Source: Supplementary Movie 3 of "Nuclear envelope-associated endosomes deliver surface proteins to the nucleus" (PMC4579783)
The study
The authors follow Pseudomonas exotoxin A (PE), a bacterial protein that binds the cell surface receptor LRP1 and is taken up by endocytosis, and study where the vesicles carrying it go in cultured human cells.

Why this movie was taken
It is part of the live-cell description of PE-containing vesicles. The cells are very probably MG63 (human osteosarcoma; named in the figure legend, not in the movie caption), loaded with PE carrying a green 488 dye (Alexa Fluor 488 in the caption, HiLyte Fluor 488 in the methods). No other treatment is mentioned. Spinning disk confocal, 60x objective, 37 °C. Single panel, one channel in greyscale: bright signal is labelled PE. No nuclear or membrane marker is shown. The file opens with a title card. Stated timing is one image every 5 s over 3 h, but the file has too few distinct frames for all of that, so the span shown is unsure. No clock or scale bar is visible in the frames supplied.

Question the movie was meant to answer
How do PE-labelled vesicles, including those in the nuclear area, behave over time in position, number and brightness?

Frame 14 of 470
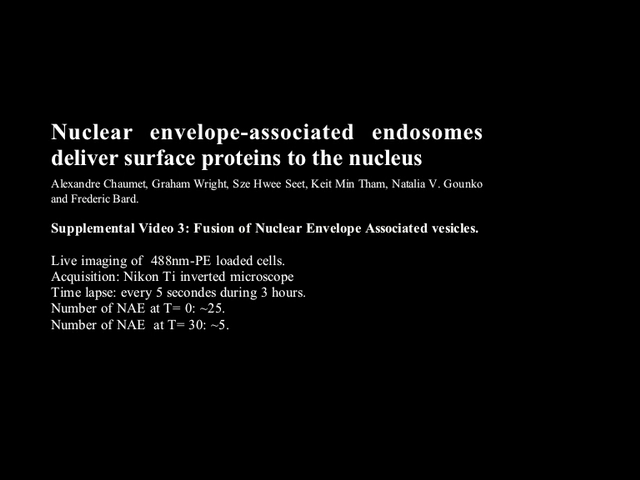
The system is the endocytic pathway of cultured human cells, very probably MG63 osteosarcoma cells, carrying Pseudomonas exotoxin A. From other work, PE binds LRP1 at the plasma membrane, enters in endocytic vesicles and is sorted through endosomes. Some reaches lysosomes, while some travels back through the Golgi and ER to the cytosol, where its catalytic domain ADP-ribosylates elongation factor 2 and stops protein synthesis. Motors on microtubules normally carry endosomes toward the cell centre, where they can fuse, divide or be held at other membranes. The authors propose a further route, in which some endosomes associate with the nuclear envelope and deliver surface proteins to the nucleus.

The dye on PE reports where the cargo is, without marking the vesicle membrane or the nuclear envelope. The movie therefore probes whether PE vesicles near the nucleus persist, move, merge or disappear.

No cell is visible yet, only the title card, so the starting state cannot be judged. The card attributes a fall from about 25 to 5 nuclear-associated endosomes (NAE) by "T=30", units unstated, to fusion. That is a claim to test: fusion should bring two spots together into one brighter spot, whereas detachment, cargo release, focus drift or bleaching could also lower the count.

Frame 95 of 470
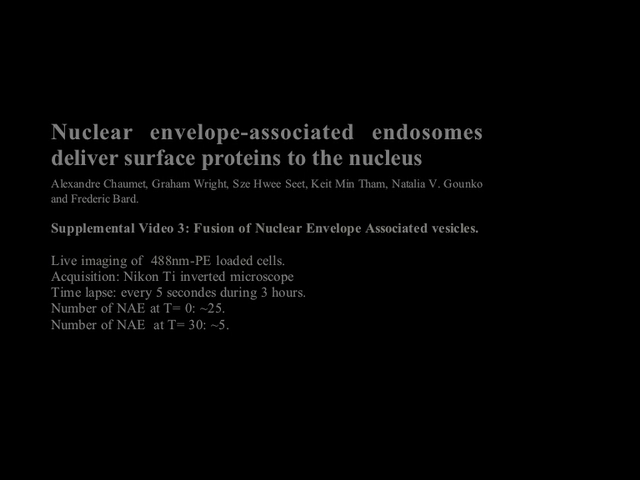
The PE-loaded cells have still not appeared: only the title card is on view, now fading out, so this interval says nothing about endosome position, number or brightness, and the dimming is an editing fade, not loss of PE signal. No biological time can be assigned to it either, so the cells' starting state has to be read from the first image that shows them.

In that image, the useful baseline will be how the PE vesicles are distributed between the nuclear area and the rest of the cytoplasm. A single optical plane without a nuclear marker cannot separate a vesicle docked on the envelope from one merely lying above, below or beside the nucleus, so a vesicle's staying in place relative to the nucleus over successive images would be suggestive of tethering, but not proof.

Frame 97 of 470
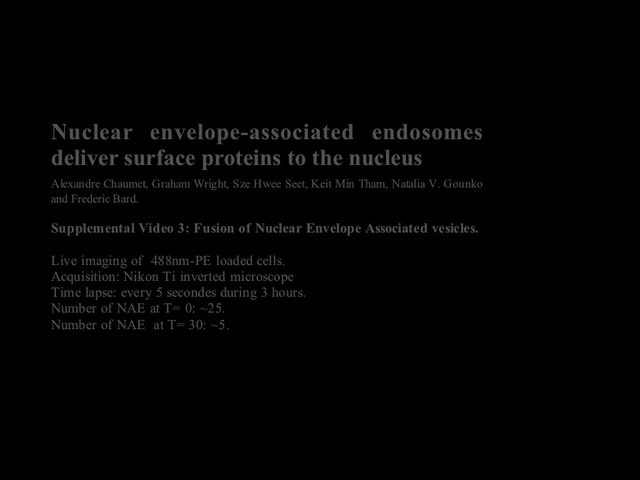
The PE-carrying endosomes are still out of view: only the title card is showing, fading further, so the cells have given no evidence yet about vesicle position, number or brightness, and the fusion claim remains untested.

One point matters for reading what follows. In other cultured cells, motors on microtubules carry endosomes at roughly 1 µm per second in short runs, so at the stated 5 s interval a running vesicle could travel several micrometres between images and be mistaken for a different one. Vesicles that are held in place or only jiggling should be much easier to follow. Apparent losses among fast-moving vesicles will therefore be weaker evidence for fusion than two slow neighbours that converge and stay together as one brighter spot.

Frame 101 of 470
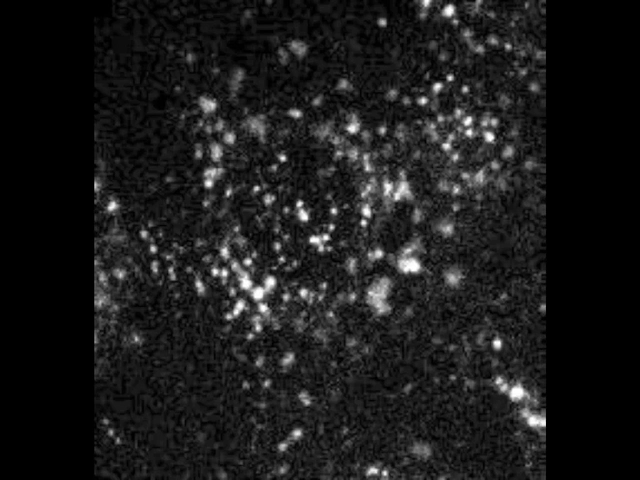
The cells have already taken up PE and sorted it into many separate endosomes: the signal is in discrete spots, with no continuous surface outline. The endosomes crowd around a darker, roughly oval area, probably the nucleus of one cell, as expected if motors have carried them inward. Others lie farther out or in neighbouring cells.

Smaller spots also lie within the dark area, including a close pair and a tight little group. These are candidates for the nuclear-associated endosomes, but they could be above or below the nucleus, and their count depends on where its unmarked edge is drawn. No clear diffuse PE signal fills this area, although a small, diluted amount released there could go undetected.

Larger, uneven bodies beside it may be late endosomes or lysosomes that have pooled cargo, or unresolved clusters. This first image shows no movement or fusion; the close neighbours are the ones to follow.

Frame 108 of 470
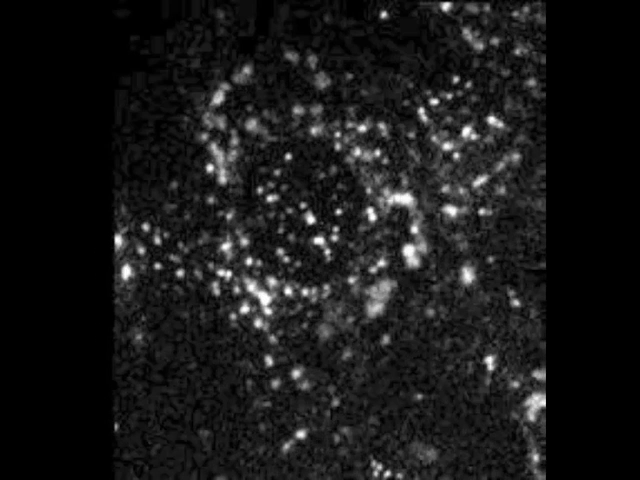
The PE endosomes over the dark nuclear area behave as if held, while those in the surrounding cytoplasm are rearranged. The close pair and most other spots in the dark area keep their mutual spacing and shift together slightly, although the whole image is shifting too. The tight group only loosens into a short chain, with no clear fall in number. Tethering to the nuclear envelope would explain this, but so would slow vesicles confined in thin cytoplasm above or below the nucleus.

Outside, endosomes change neighbours and some line up in a row beyond the nucleus, probably along a microtubule. Far from the nucleus, perhaps in another cell, two vesicles approach, become a touching doublet, then remain one elongated body. This is a candidate fusion, though docking without mixing would look alike. The large bodies beside the nucleus change shape but persist, consistent with late endosomes or clusters being remodelled. The claimed nuclear-area fusion remains undemonstrated.

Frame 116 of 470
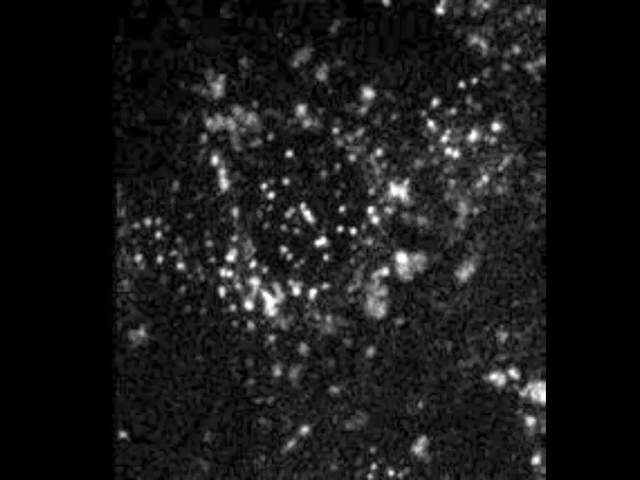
The PE endosomes over the dark area are confined but not rigidly fixed. Most keep their places and number, while a few shift over short distances relative to their neighbours. The central pair closes into a rod, separates, then forms a rod again, which fits repeated contact better than completed fusion. Two other endosomes swing around each other and drift apart, one toward the nuclear edge. If they are tethered, the hold allows local movement; vesicles confined in thin cytoplasm would look similar.

At the lower nuclear rim, a row of about four spots shortens to two or three, with two neighbours apparently becoming one. This is a candidate fusion, but the loss of a spot from the focal plane could mimic it.

Cytoplasmic endosomes reorganise more: the curved chain beside the nucleus breaks up as its large bodies change shape, and the outer row forms a thin line before fading, perhaps a cargo tubule or vesicles on one microtubule. A large fall in nuclear-area endosomes is still not evident.

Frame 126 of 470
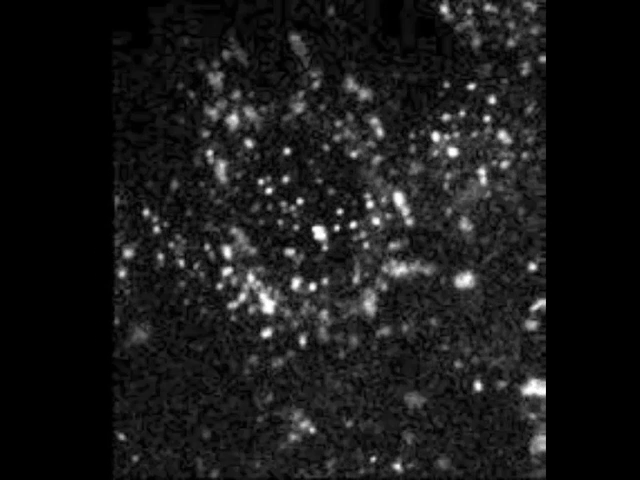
The nuclear-area endosomes now give their clearest candidate fusion so far. The rod in the middle of the dark area first comes apart again: one partner stays behind as a lasting single spot, while the other, itself slightly elongated, closes on a bright neighbour, touches it end to end to form a chain, then shortens with it into one compact, brighter body. A small satellite stays separate. The gradual approach followed by compaction, with little change in the total PE signal of the group, fits docking and then membrane merger that pools PE, which is stronger evidence than the earlier, reversible contacts. Tight clustering or overlap in depth could look alike, since nothing here reports content mixing.

Nearby endosomes, including the short row toward the nuclear edge and the trio on the opposite side, largely keep their spacing, so the convergence is local rather than whole-image drift. The number of nuclear-area endosomes does not clearly fall.

In the cytoplasm, the star-shaped body beside the nucleus condenses and gains a trailing tail, while a larger one stretches into an uneven band, probably endosomes or clusters being pulled along microtubules.

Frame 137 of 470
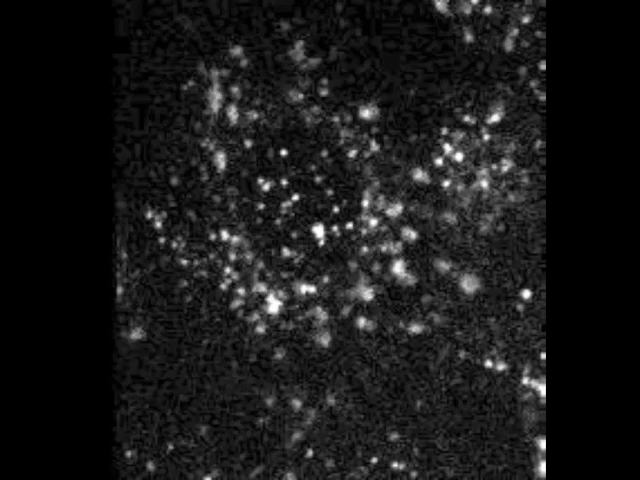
The PE endosomes over the nuclear area remain confined, and the body formed by the apparent merger in the middle persists: it stays compact and bright throughout, with its small satellite now touching it. That durability fits fusion better than the earlier reversible contacts did, though stable docking remains possible. Two neighbouring pairs also close up, one in the upper trio and one at the lower rim, where the spots end as a touching doublet. These are contacts, not completed fusions, and most other nuclear-area endosomes persist, so no large fall in number is evident.

In the cytoplasm, traffic also runs toward separation. A large endosome or cluster outside the nucleus stretches toward it, rounds up with a tail, then lies apart from a smaller, dimmer body. This could be motors pulling out a tubule followed by fission, or a neighbour docking briefly and leaving. Meanwhile the uneven band shortens to a compact doublet, and the bright rod near the nuclear edge breaks into several spots.

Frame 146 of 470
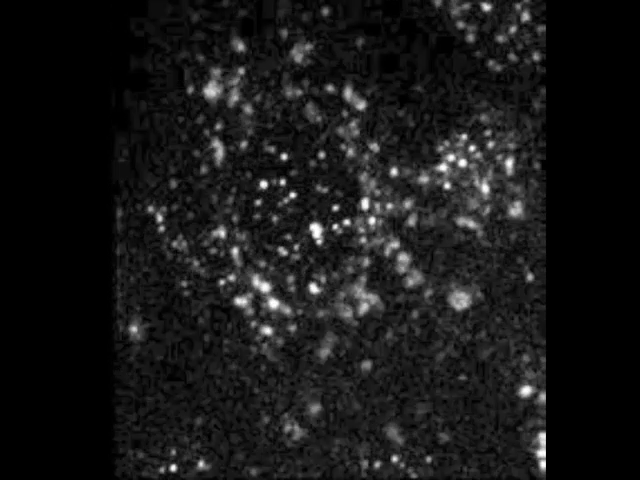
The confined PE endosomes over the nuclear area keep pairing up, and two of the contacts described earlier now look like completed mergers. The touching pair in the upper trio stays double at first, then becomes one compact, bright spot that remains single. At the lower rim, the doublet contracts, briefly looks double again, then settles as one bright body. Docking followed by membrane fusion would explain both, although vesicles pressed together below the resolution limit would look the same. The central body and its satellite persist, as do the pair toward the nuclear edge and most other spots, so there is no overall fall in number yet.

Cytoplasmic endosomes show more shape change. The large body beside the nucleus stretches and resolves into two neighbours in a line, suggesting fission or the separation of docked vesicles. Farther out, a dim companion approaches a large round body and abruptly disappears. That body broadens without clearly brightening, so loss of focus is as plausible as fusion.

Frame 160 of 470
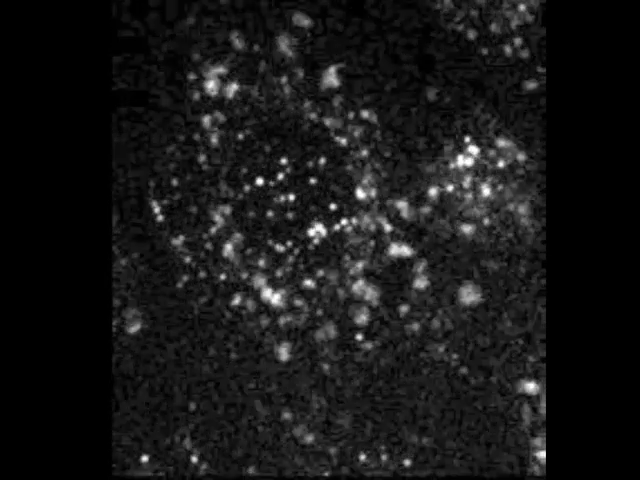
The PE endosomes over the nuclear area are still held locally, but two of the apparent mergers now look less complete. The bright central body stays compact for most of the interval, then ends as a lumpy cluster of several small spots. A fused endosome could have divided, but vesicles clustered below the resolution limit and now loosening explain this more simply. At the lower rim, the body called merged resolves into two neighbours, which close up again into one elongated, dimmer spot. I would therefore downgrade both from probable fusion to reversible docking or clustering. Only the upper-trio merger still stays single and bright.

The short row between the central cluster and the nuclear edge tightens into a chain of about three spots that remain distinct. There is no clear overall loss of nuclear-area endosomes.

In the cytoplasm beside the nucleus, large endosomes stack, separate, then meet as a bright doublet, probably moved by motors. Contact is frequent in both regions, and contact alone does not establish fusion.

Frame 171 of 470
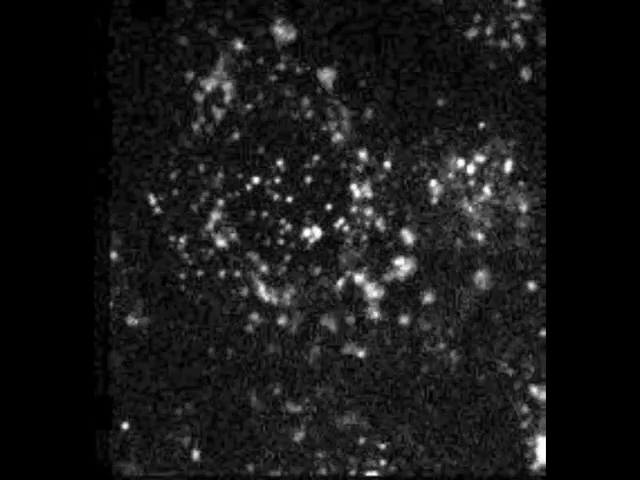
The PE endosomes over the nuclear area stay confined while larger bodies in the nearby cytoplasm are stretched and reshaped. The central cluster compacts into a doublet, opens into distinct spots and gathers again as a lumpy group. This second cycle strengthens the case for reversible clustering over completed fusion. The short chain toward the nuclear edge rearranges but keeps about three spots, and the brightest spot of the upper trio stays single. No broad fall in number is evident, and the dim spots at the lower rim are too faint to count reliably.

In the cytoplasm, the bright doublet rounds up, draws out into a long band toward a large round neighbour, then quickly shortens to a compact body. Opposing microtubule motors probably pull out such tubules, and membrane tension recoils them when a motor lets go. Brief contact could have exchanged cargo, but both bodies persist, so full fusion is unlikely. The body finally trails a tail toward the perinuclear cluster.

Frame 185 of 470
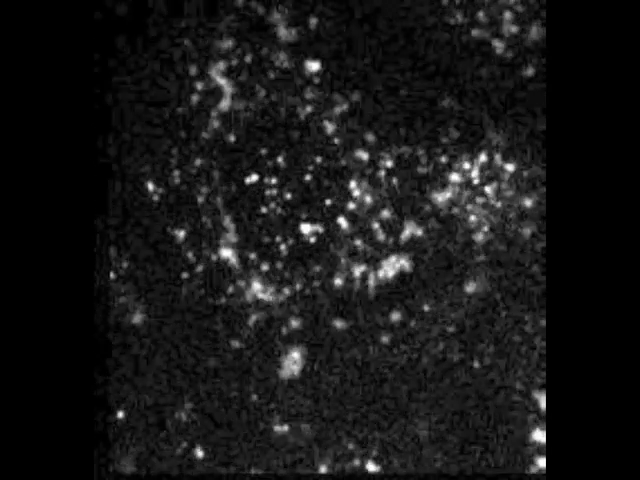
The PE endosomes over the nuclear area keep regrouping locally, with no broad fall in number. The short chain toward the nuclear edge contracts into one bright, slightly elongated spot, a new candidate fusion, although endosomes packed too tightly to resolve remain possible. In the upper trio, the bright spot and a small neighbour separate and then touch again. The central group stretches but stays lumpy, consistent with a cluster.

In the cytoplasm beside the nucleus, the compact body meets its large round neighbour, and they become one long band that shortens into a thick, uneven body. The earlier judgement that these two were unlikely to fuse now needs loosening, but the lumpiness still favours a cluster over full mixing.

Farther out, a broad, dim body appears, extends toward a smaller vesicle, then pulls back into a brighter, compact form while the vesicle stays separate. It may have gathered from nearby endosomes or risen into focus; a tubule pulled by motors and then released would explain the retraction.

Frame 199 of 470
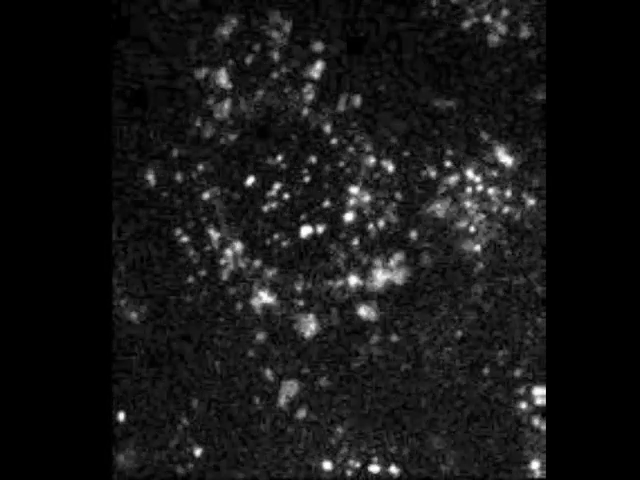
The PE endosomes over the nuclear area make another contact that reverses. The central cluster extends a short bar to the bright spot formed from the neighbouring chain; the bar then becomes a separate small vesicle and settles back beside the central body, while the neighbour rounds up and moves away. A motor-pulled tubule that broke, or a vesicle shuttling between two docked partners, would fit; cargo exchange cannot be read here. In the upper trio, the bright spot and its touching neighbour form an elongated doublet that shortens until it is nearly round, a new candidate fusion. Nuclear-area endosomes show no broad fall in number.

In the cytoplasm, the thick body beside the nucleus gathers, loosens into several spots and regroups, which favours a cluster over one fused endosome.

The broad outer body travels inward, probably carried by dynein, then stretches and comes apart. A bright leading part stays near the perinuclear endosomes, while a dimmer trailing part, briefly rejoined to it by a faint band, moves back outward. This looks like fission with opposing motors pulling the parts away from each other, although two docked endosomes separating would look similar.

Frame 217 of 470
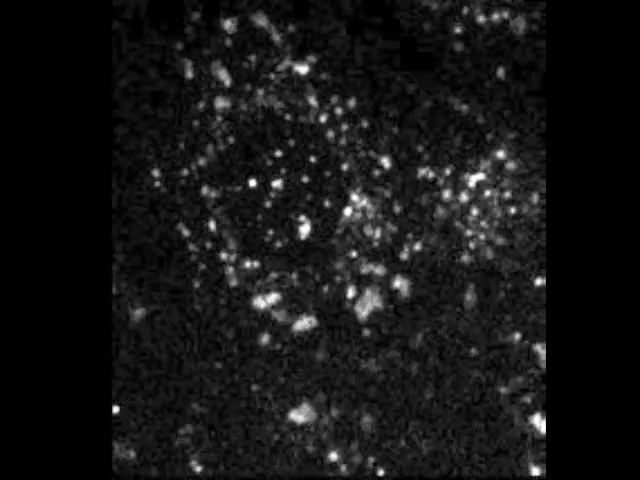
The PE endosomes over the nuclear area consolidate in several places while their surroundings hold. The bright spot of the upper trio, until now a touching doublet, becomes fully round and stays so, as fusion would leave it. The central body and its small satellite close up over several images and end as one elongated, knobbed body. In a nearby group of dimmer endosomes, a lasting close pair becomes one brighter spot. The last two still look lumpy or have only just become single, so docking is not excluded. Other spots persist, and the count drops by only a few. The neighbour that moved away now lies against the cluster at the nuclear edge, still distinguishable.

In the cytoplasm beside the nucleus, the thick body and the oval below it join into a branched mass, which then splits into a broad body and a separate smaller one, so joining was again reversible.

The two parts of the former outer body behave differently. The leading part stays below the nucleus, where it repeatedly puts out and loses a tail. The trailing part lingers farther out, stretches, then moves outward and becomes brighter and more compact, probably as kinesin prevails. Separation thus left one part near the nucleus and sent the other away.

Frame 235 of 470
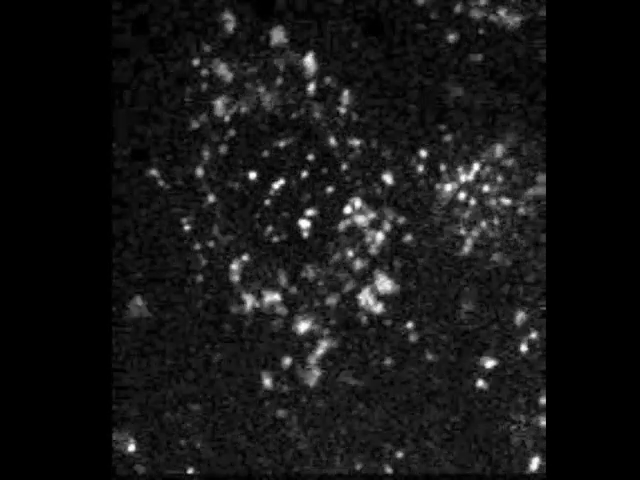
The PE endosomes over the nuclear area loosen again. The knobbed central body elongates, then opens into a main spot with two smaller neighbours, so the consolidation I described last time looks like reversible clustering rather than fusion. Nearby, a bright spot becomes a short row, then draws in to a rod with a smaller spot trailing it; this is probably the pair I called newly merged, and it weakens that candidate too. The isolated bright spot beside it stays compact, and there is still no broad fall in number.

The outer body shows bidirectional transport resuming. It stays put for about half the interval, then stretches, curves and moves quickly toward the perinuclear endosomes, ending as a long, uneven band. Dynein pulling along a curved microtubule would explain this. Several small vesicles also appear along its approach, either arriving or entering focus.

Beside the nucleus, the large bodies join into bands and partly separate again, so contact remains largely reversible.

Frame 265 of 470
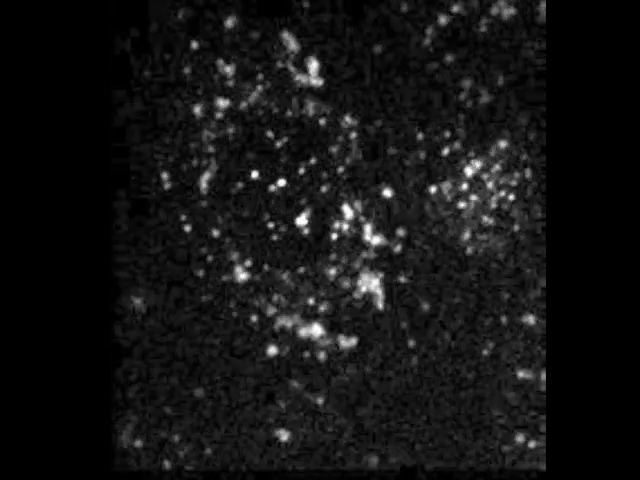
The PE endosomes over the nuclear area stay confined and keep exchanging contacts, without a broad fall in number. The rod near the isolated bright spot separates into a bright spot and a dimmer neighbour that remain a close pair, so this earlier candidate was probably two docked vesicles. The central group draws together into a compact, wedge-shaped body with a small satellite, continuing its cycle of loosening and tightening.

Cytoplasmic endosomes consolidate more clearly. The two large bodies beside the nucleus meet early and stay together through most of the interval as one thick, irregular mass, longer-lasting than their previous joining, before it stretches and grows a tail. Fusion is possible, but a tight cluster pulled by motors fits equally well. Below the nucleus, the inward-moving outer body reaches a perinuclear neighbour, and the two apparently condense into one bright body. That body later lengthens into an uneven bar, so even this delivery of cargo to the perinuclear pool does not establish complete mixing.

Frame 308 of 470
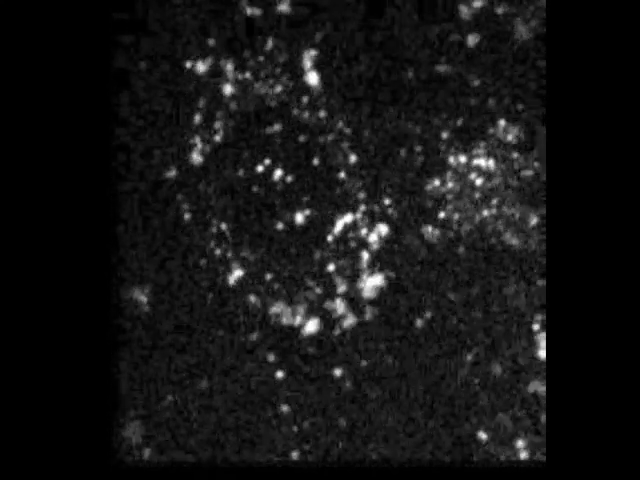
The PE endosomes over the nuclear area stay confined, but their number now falls clearly, from about 17 to 11. Two small neighbours beside the central body draw together, form a doublet and become one spot that stays single, while their combined PE signal is preserved, so fusion is the simplest reading. The central body's old satellite is drawn into the body itself, which then becomes smaller and knobbed; the newly merged spot is now its separate neighbour. Other small endosomes fade or slip from view without an evident merger, as cargo loss or movement out of focus would produce. In the upper group, the isolated bright spot and neighbouring pair end as two close pairs; the extra spots could come from fission, arriving neighbours or a change of focus.

At the nuclear edge, the bright cluster opens into a row of distinct vesicles, regathers and ends as a curved rod, again favouring reversible clustering, probably along a shared microtubule.

In the cytoplasm beside the nucleus, the large mass stretches and loosens but never clearly divides, then tightens into a bright, lumpy body. Below the nucleus, the endosomes line up into a band, gather, stretch, then resolve into a bright body beside a broader, dimmer one. That unequal brightness argues against complete mixing of PE in the earlier apparent joining.

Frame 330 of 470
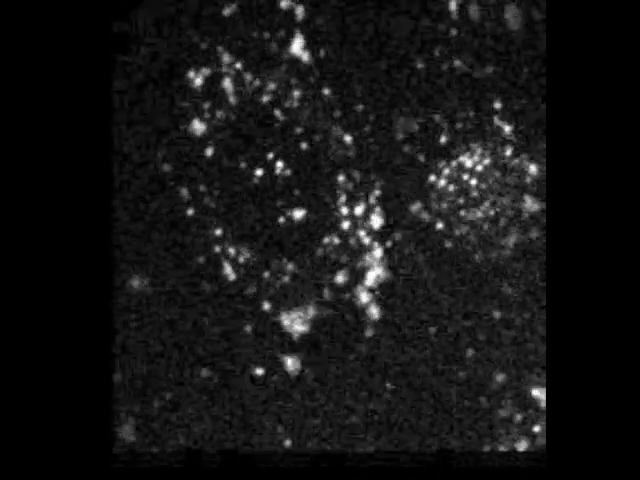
The PE endosomes at the nuclear edge disperse and change partners instead of fusing. The curved rod becomes an arc, then a clump, and finally opens into many compact, distinct spots. It was therefore a chain of separate vesicles, probably pulled apart by motors on neighbouring tracks. Over the nucleus, the four spots persist, one pair spacing out while the other stays close, and the central body keeps its satellite. Local number holds, or even rises at the edge, though focus may contribute.

Below the nucleus, two clusters nearly join midway, then part. One gathers into a broad, uneven body, while the other moves up alongside the nucleus and meets the large mass there, forming a long, beaded chain. Such exchange fits reversible docking along shared microtubules, so the mass's earlier persistence does not mean that it had become one endosome.

Farther out, a bright body lingers, then moves quickly inward, suggesting renewed dynein-driven transport.

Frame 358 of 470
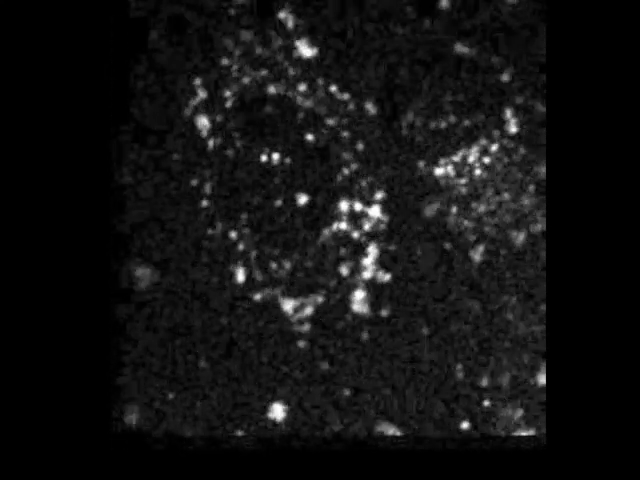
The PE endosomes over the nuclear area now give their best candidate fusion. One of the four spots of the upper group vanishes from its place just as a spot appears beside a lone endosome about a sixth of the nuclear width away, so it probably crossed that gap between two images. The two touch, shorten over a few images and become one spot carrying most of their summed PE signal, which stays single for the rest of the interval. Lasting compaction with signal kept is what fusion predicts, although very close docking is not excluded. The rest of the group becomes two bright spots, drawing closer, and a dim companion. The central body rounds up while its separate neighbour moves slightly away. Dim spots elsewhere over the nucleus also drop out, and the count roughly halves, to about five or six.

At the nuclear edge, the dispersed spots regather into a loose ring but stay distinct. Beside the nucleus, the beaded chain breaks early: its lower part rounds up as a separate body, then sits against the rest, supporting reversible docking.

The outer body that had run inward lingers below the perinuclear cluster and seems to touch it, then separates and moves rapidly outward, bright and compact. This suggests a switch from dynein to kinesin, so arriving near the nucleus does not commit a vesicle to staying there.

